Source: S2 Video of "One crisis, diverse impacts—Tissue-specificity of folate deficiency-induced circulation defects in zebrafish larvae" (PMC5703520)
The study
The authors use the transgenic zebrafish line Tg(hsp:EGFP-γGH), in which heat shock (38–39°C, 1 h at 9 and again at 24 hours post fertilization) induces γ-glutamylhydrolase fused to EGFP. The enzyme converts folate polyglutamates to monoglutamates, which leave the cell, so the embryo becomes folate deficient. They examine blood, heart and vessels in these larvae.

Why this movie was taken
It is part of the basic description of the folate-deficient larvae, paired with a movie of a control larva (heat-shocked, non-fluorescent transgenic). It shows the mid-trunk region of one 7-day-old folate-deficient larva mounted in 3% methyl cellulose, in lateral view with anterior to the left. Single panel, appears to be colour transmitted light; no fluorescent marker is shown. The grade of deficiency (mild or severe) is not stated. No clock or scale bar is printed; frame rate and pixel size are not given for this movie.

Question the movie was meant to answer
What does blood flow, and the location of blood cells, look like in the trunk of a folate-deficient larva?

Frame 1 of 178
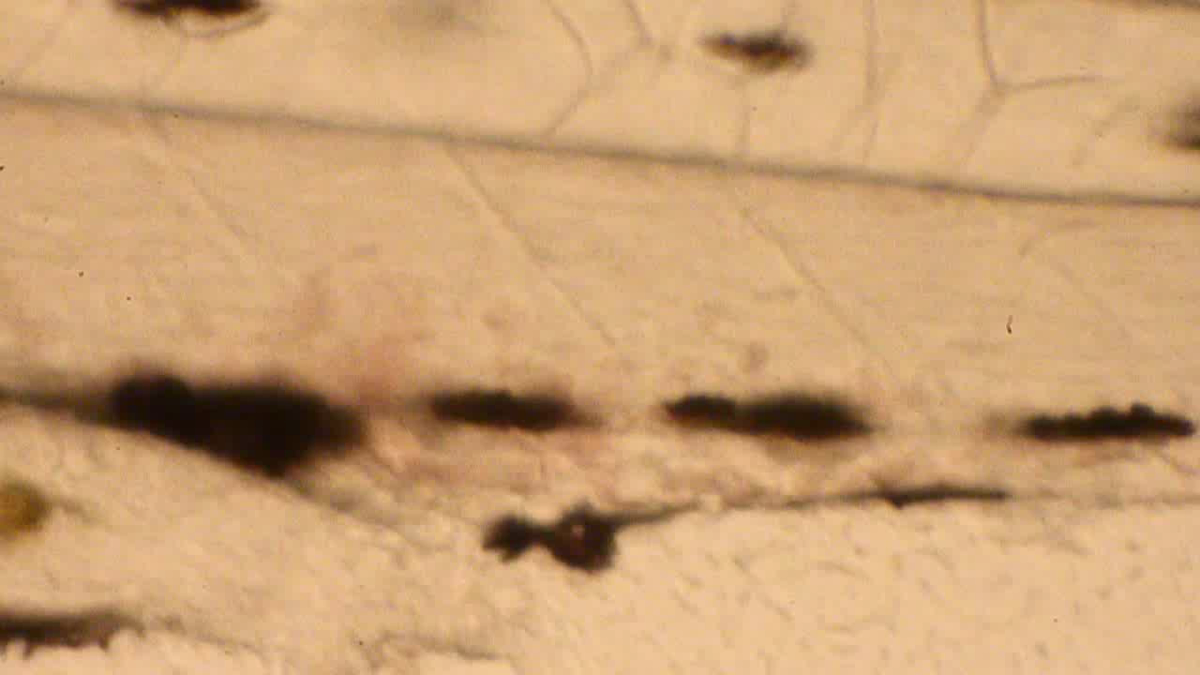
The trunk of this 7-day larva carries a closed circuit: the dorsal aorta takes blood tailward just beneath the notochord, segmental vessels supply the muscle and neural tube, and the posterior cardinal vein returns blood toward the heart. In a healthy larva, hemoglobin-filled erythrocytes stream through it with each heartbeat. Dividing blood progenitors need folate-derived one-carbon units to make thymidylate and purines, so depleting folate could limit red cell production; the heart and vessel walls could also suffer. The movie tests whether blood moves through this stretch and stays inside its vessels.

Large vacuolated notochord cells probably make the branching borders at the top, and the notochord's ventral sheath the long line below them. Oblique myosepta still divide the ventral muscle into segments, so the basic trunk plan has formed. Melanophores of the ventral stripe line the lower muscle edge. Ahead they lie over what is probably the tapering gut; farther back a strip of tissue separates them from the ventral body margin, probably with the fin fold beyond it. The main vein should run along this stripe, where melanin can hide it.

The unstained tissue shows a faint, diffuse reddish tint around the anterior stripe melanophores, probably hemoglobin in red cells. It has no sharp vessel outline, so it could be blood in a deep, out-of-focus vessel or blood that has pooled or leaked; one frame cannot establish flow or choose between these.

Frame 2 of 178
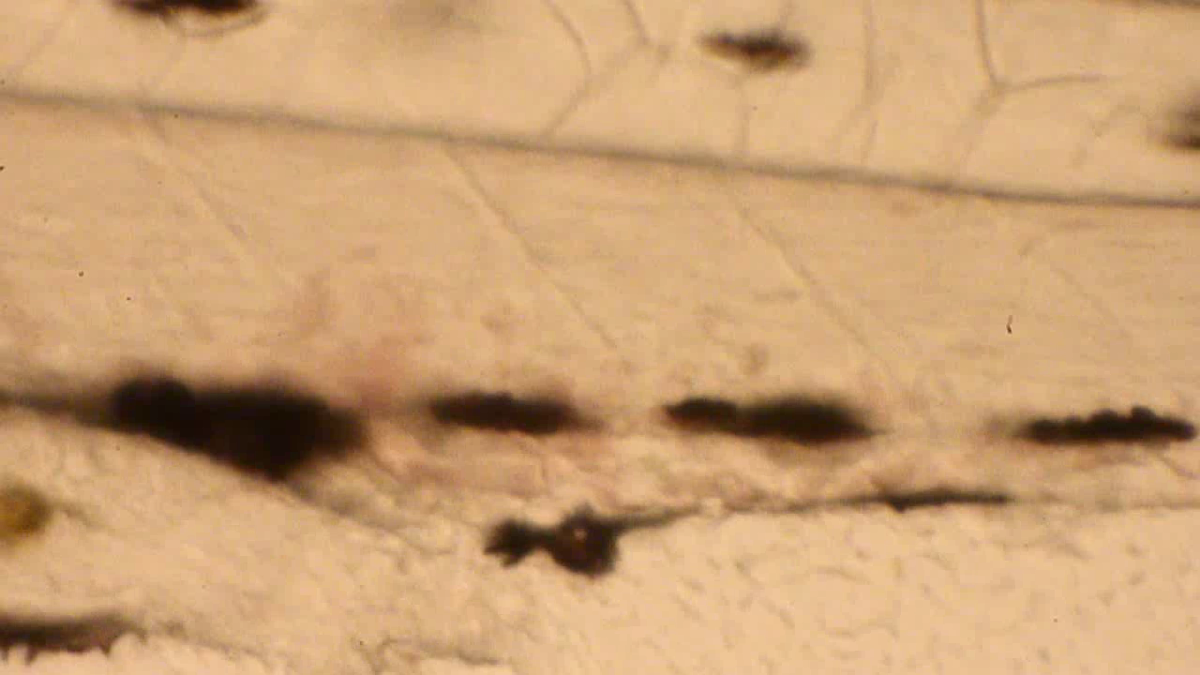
Red cells appear to be moving already, although one step is weak evidence. Beneath the notochord sheath, faint dark bodies in the line of the dorsal aorta edge tailward by roughly half a red-cell length. Just dorsal to the large anterior stripe melanophore, another edges headward, as red cells in the axial vein should. These steps are small and the cells are pale against the muscle, so only continued travel in the same directions would establish flow.

The reddish tint beside the anterior stripe melanophores, probably hemoglobin, and a small round body just above the ventral stripe keep their places relative to the tissue. The round body is not being carried by flow; it could be a stationary cell or a fixed tissue feature.

The ventral stripe and the ventral body margin sit very slightly lower while the notochord sheath holds still. If this recurs, soft ventral tissue may be moving against the stiff notochord, or the body may be rolling slightly; one step cannot show that.

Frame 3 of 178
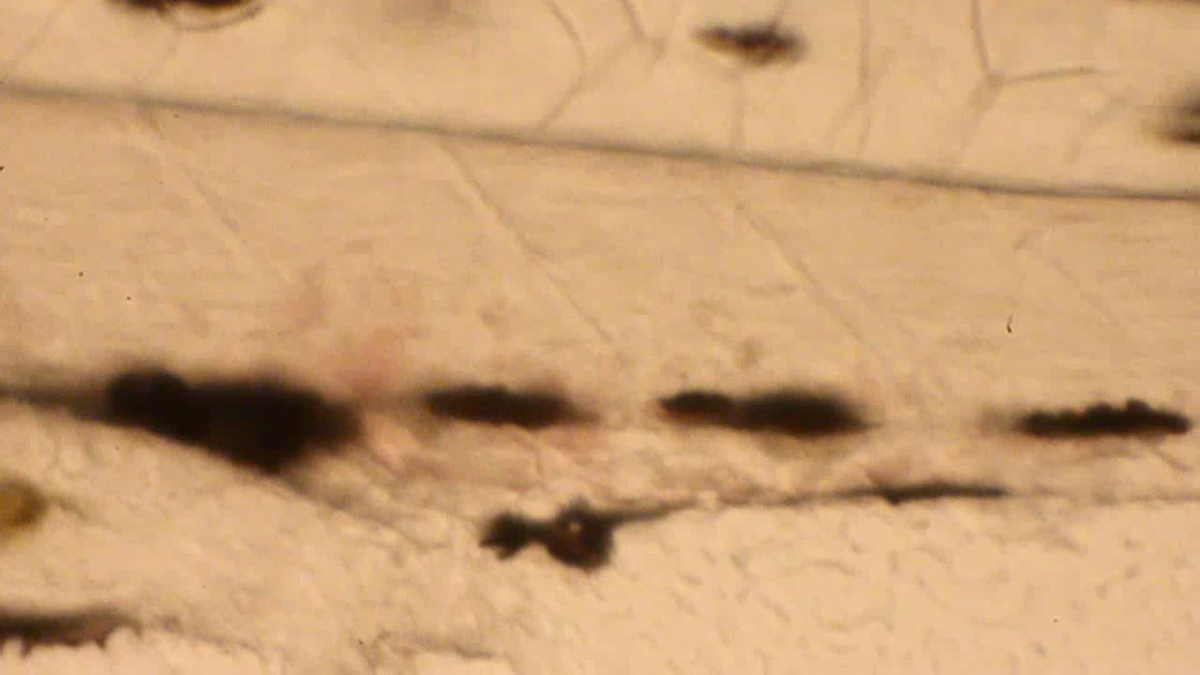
The larva's trunk moves as one piece over this step: notochord sheath, myosepta, stripe melanophores and ventral body margin all shift dorsally and forward together. Because the stiff notochord moves as well, this is probably a small slide or tilt of the body in the methyl cellulose, or movement of the stage, and says little about gut or heart.

Within the shifted tissue, red cells seem to carry on along the same two routes. A dark body beneath the notochord sheath gains about another half cell length tailward, as in the dorsal aorta, and one above the anterior stripe melanophore edges headward. Two steps in opposite directions cannot come from a shift of the whole body, so slow flow through artery and vein is becoming the better reading. The reddish tint, probably hemoglobin, and the small round body stay fixed beside the stripe melanophores.

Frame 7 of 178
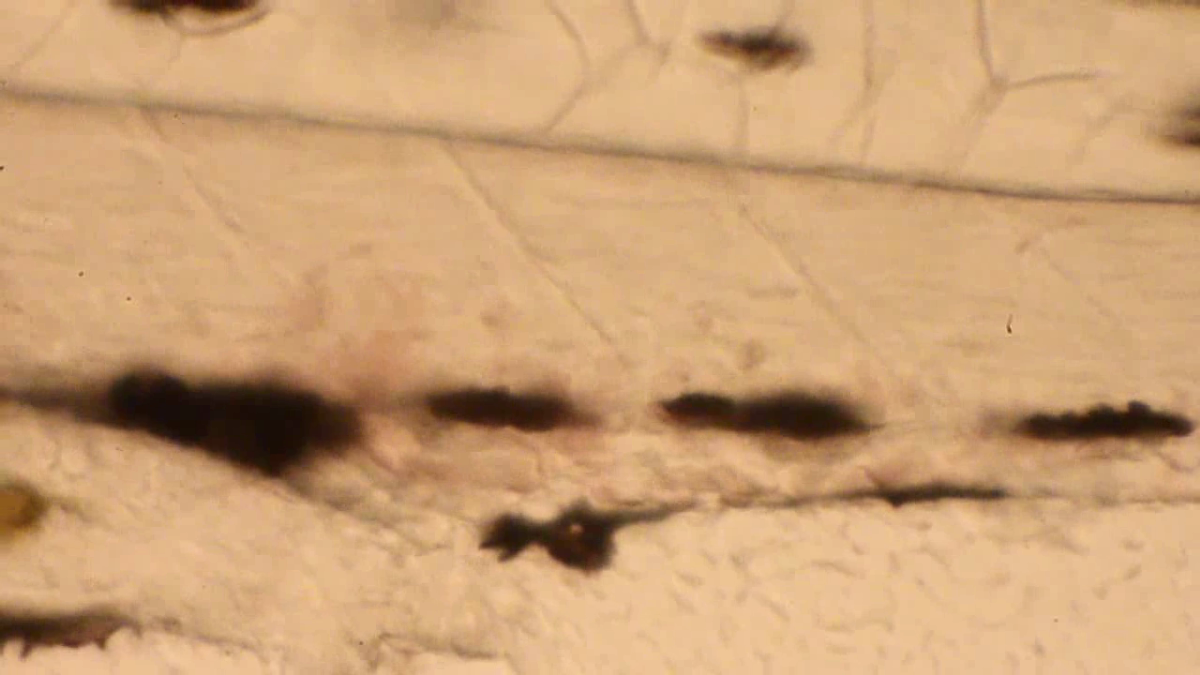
Blood is flowing slowly through this trunk, carried by separate red cells. Beneath the notochord sheath, cells in the dorsal aorta advance tailward by about two cell lengths over these four frames. Above the anterior stripe melanophore, cells in the axial vein move headward by about one. Another descends a segmental vessel toward the vein, the direction of a segmental vein. These opposed directions complete the expected loop and cannot come from body movement. The cells are widely spaced, which is why they are so faint against the muscle.

The reddish tint beside the anterior stripe melanophores, probably hemoglobin, keeps its place and extent and does not share in this traffic.

The trunk rises slightly further and then slips ventrally and tailward, partly undoing its earlier shift. Notochord and stripe move together, so the body is probably rocking in its mount.

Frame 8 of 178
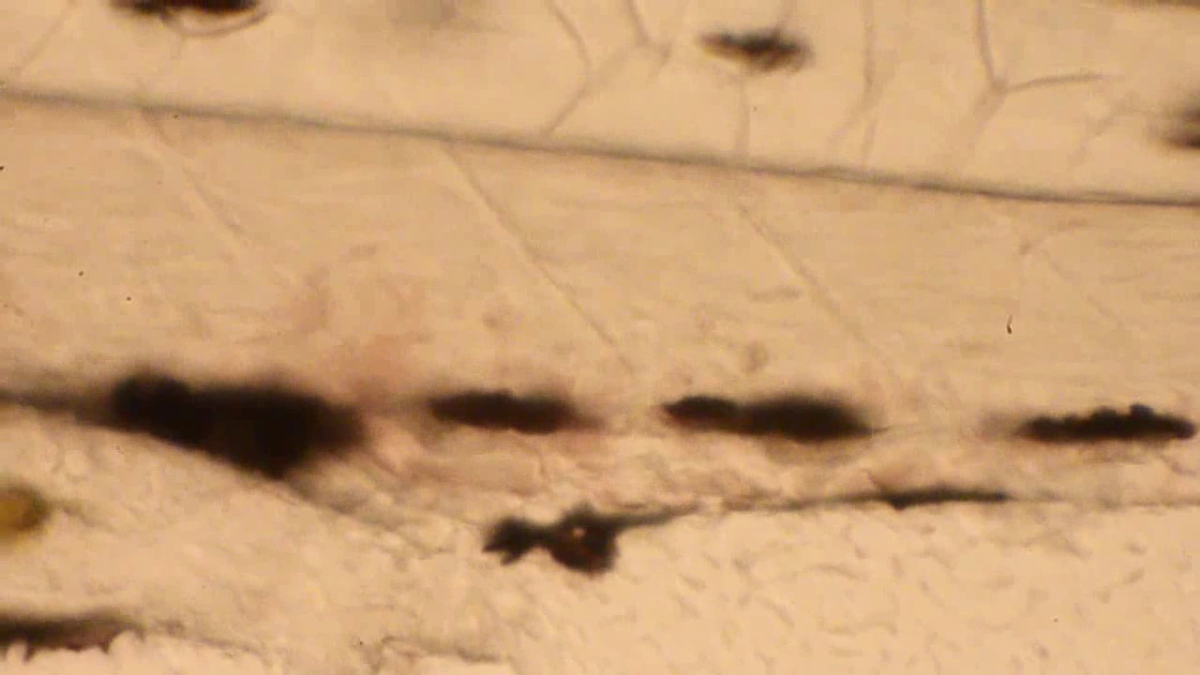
Red cells keep moving along the same routes. Over this single step the aortic cells beneath the notochord gain a fraction of a cell length tailward, and the vein cell above the anterior stripe melanophore edges headward by less, so venous return is slower than aortic outflow here. The reddish tint beside the anterior stripe melanophores stays fixed.

The trunk continues the slight ventral and tailward slip seen at the end of the last interval. Stripe melanophores, small round body and ventral body margin all take part, while the notochord sheath moves less. That could be a slight tilt of the body, or soft ventral tissue giving more than the stiff notochord; the difference is too small to decide. It is not blood movement, because artery and vein carry cells in opposite directions through it.

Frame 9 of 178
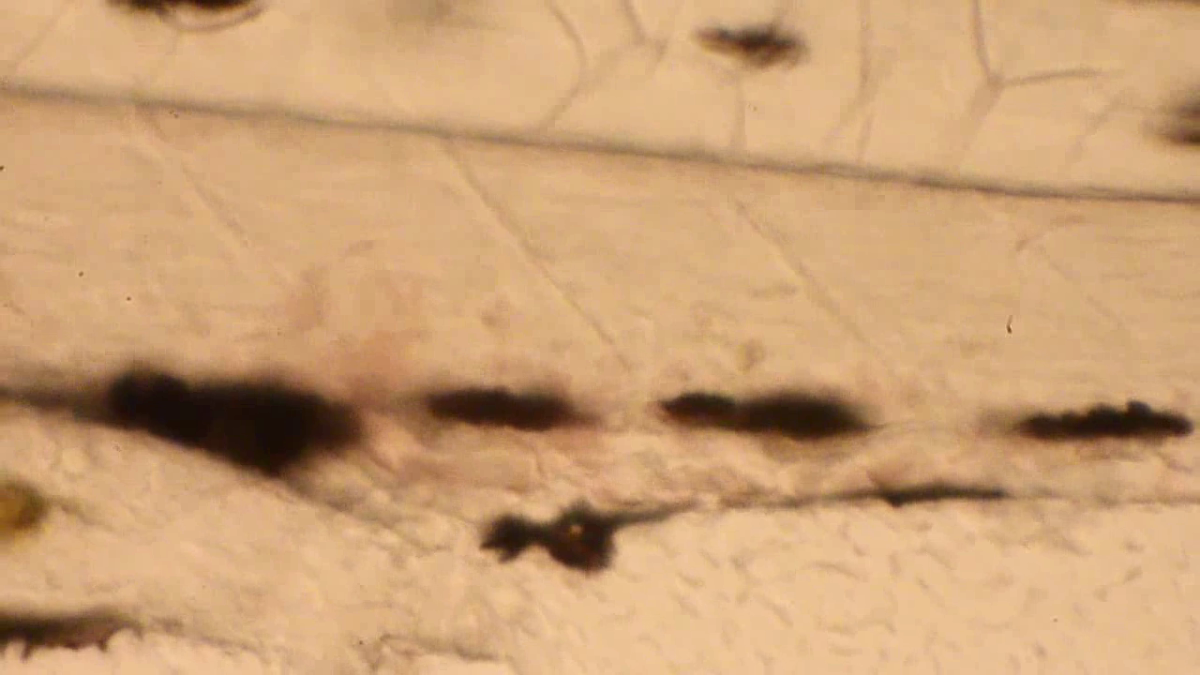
The larva's trunk now swings back dorsally and forward, reversing the slip of the last two notes. The notochord sheath, the overlying melanophores, the stripe melanophores and the ventral body margin all take part. The sheath moves at least as far as the ventral tissue, which weakens the idea from frame 8 that soft ventral tissue was giving against a stiff notochord; a small roll or rocking of the whole body fits better. This is the second dorsal-forward shift, after the one at frame 3. Heartbeat recoil could cause such a back-and-forth, but two swings do not establish a rhythm, and a disturbed mount remains possible.

Red cells continue through the swing in their own directions, a fraction of a cell length tailward in the aorta and less than that headward in the vein. The reddish tint, probably hemoglobin, and the small round body travel only with their neighbouring melanophores.

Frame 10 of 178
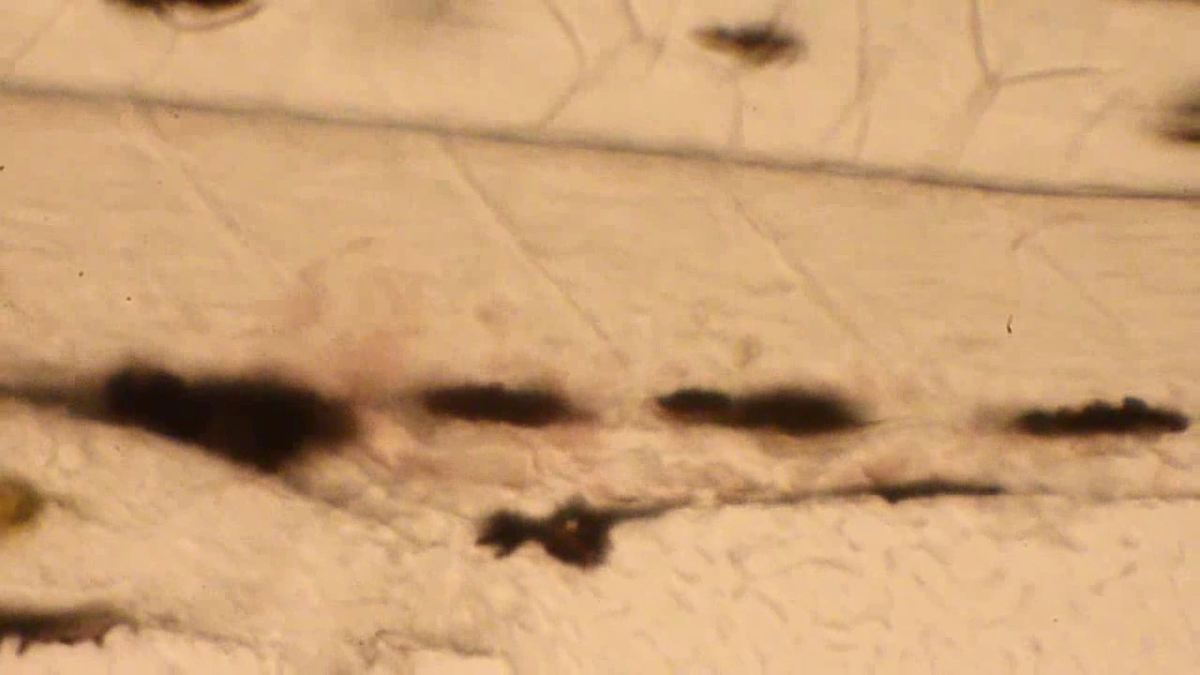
The larva's trunk continues its dorsal and forward swing, but now the ventral tissue travels about twice as far as the axis. The stripe melanophores and the ventral body margin with its pigment cell shift clearly, the notochord sheath by about half as much. A small roll about an axis near the notochord would produce this gradient, as would soft ventral tissue lagging and then catching up; these few swings show no regular rhythm to separate them.

Red cells keep to their routes as the tissue carries them along. Aortic cells gain about half a cell length tailward beneath the notochord, and the vein cell above the anterior melanophore moves a little headward. The reddish tint stays beside the same anterior melanophores.

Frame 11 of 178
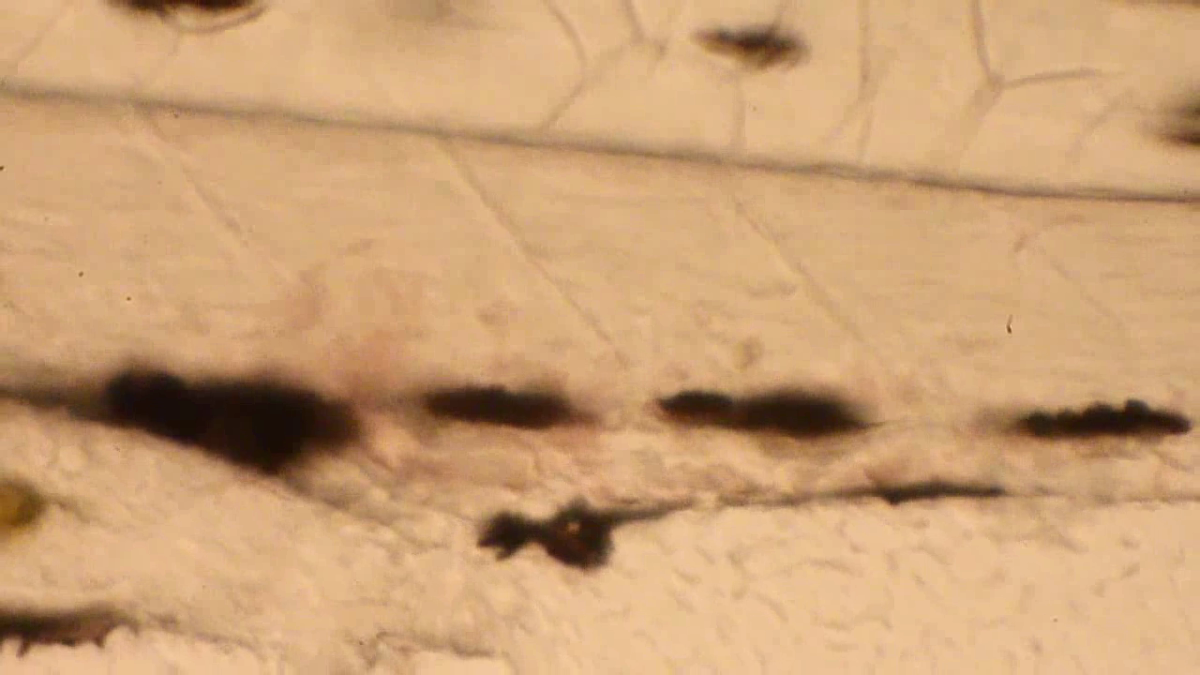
The larva's trunk has reversed again, slipping slightly ventrally and tailward. Notochord sheath, myosepta, stripe melanophores and ventral body margin share this slip almost equally, so it looks like the whole body moving and gives no sign of independent gut movement. The repeated reversals are compatible with a transmitted heartbeat, but without a time scale or regular period they do not show that the heart is driving them.

Aortic red cells advance tailward by more than half a cell length, while the leading vein cell hardly moves in this step. The faster aorta fits arterial flow ahead of a slow venous return, although one step is too short to measure either. The reddish tint, probably hemoglobin, and the small round body shift only with the neighbouring melanophores.

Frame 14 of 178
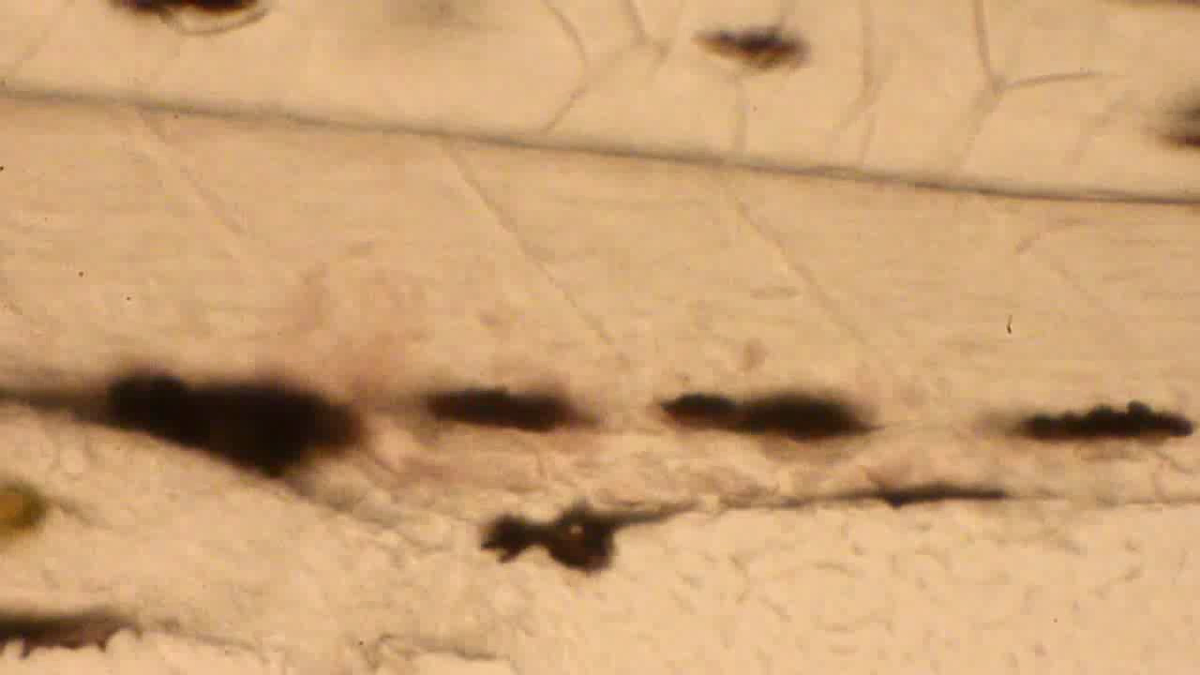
The dorsal aorta passes red cells steadily: one travels about two cell lengths tailward over these three frames, and a new cell enters the anterior end of this stretch. In the axial vein, cells above the anterior stripe melanophore advance headward by about half a cell length. The vein is therefore several times slower than the aorta, and the wide gaps between cells in both suggest few red cells in circulation. The reddish tint beside the anterior melanophores does not take part.

The trunk carries on the slight ventral and tailward slip in small steps. Stripe melanophores and ventral body margin move a little farther than the notochord sheath, as in a small body roll or a lagging response of soft ventral tissue. The margin neither narrows nor bulges, so gut movement gains no support.

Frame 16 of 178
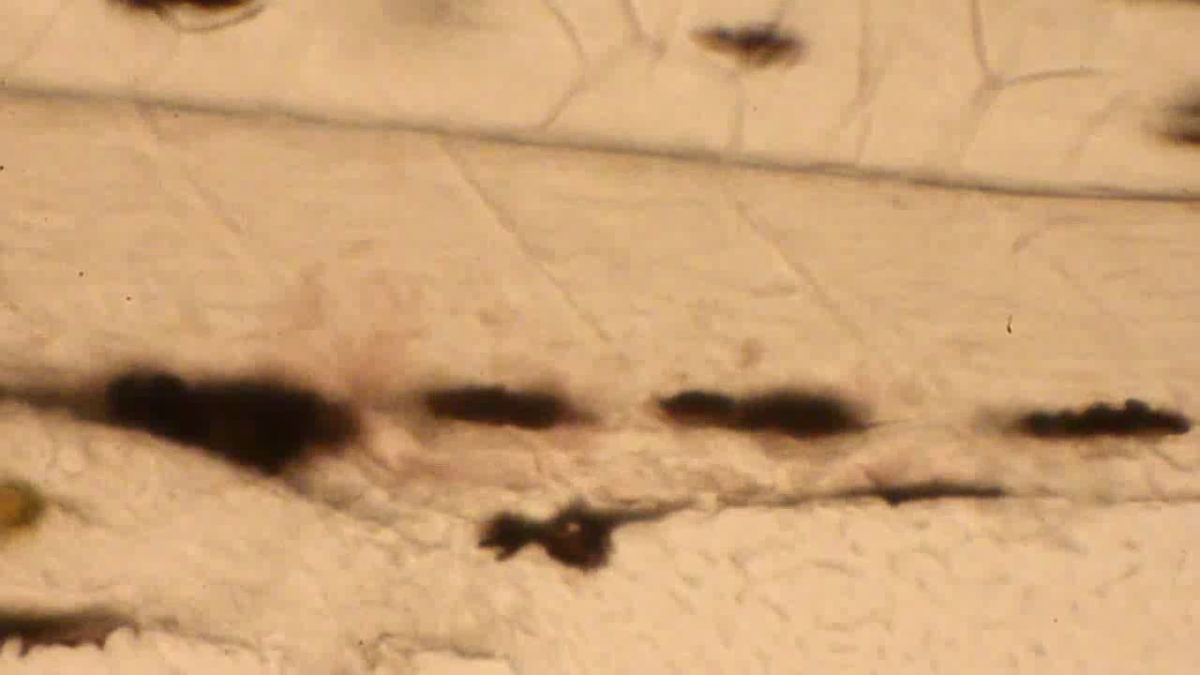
The larva's trunk holds nearly still for a step, then jerks slightly dorsally and forward. Notochord sheath, myosepta, stripe melanophores and ventral body margin move by nearly the same amount, so this swing looks like the whole body shifting, without the ventral gradient seen at frame 10.

This is the third such swing, after those at frames 3 and 9–10, and the spacing of about six to seven frames suggests a regular period. Heart recoil or a body rocking in its mount after a disturbance could both give that, and three swings with an unknown frame rate do not decide.

Red cells move forward through the jerk without reversing with it. A new aortic cell advances more than a cell length tailward, an older one leaves this stretch, and the vein cells above the anterior melanophore continue headward at less than half that pace. The heart is therefore still pushing blood, whether or not it also moves the trunk.

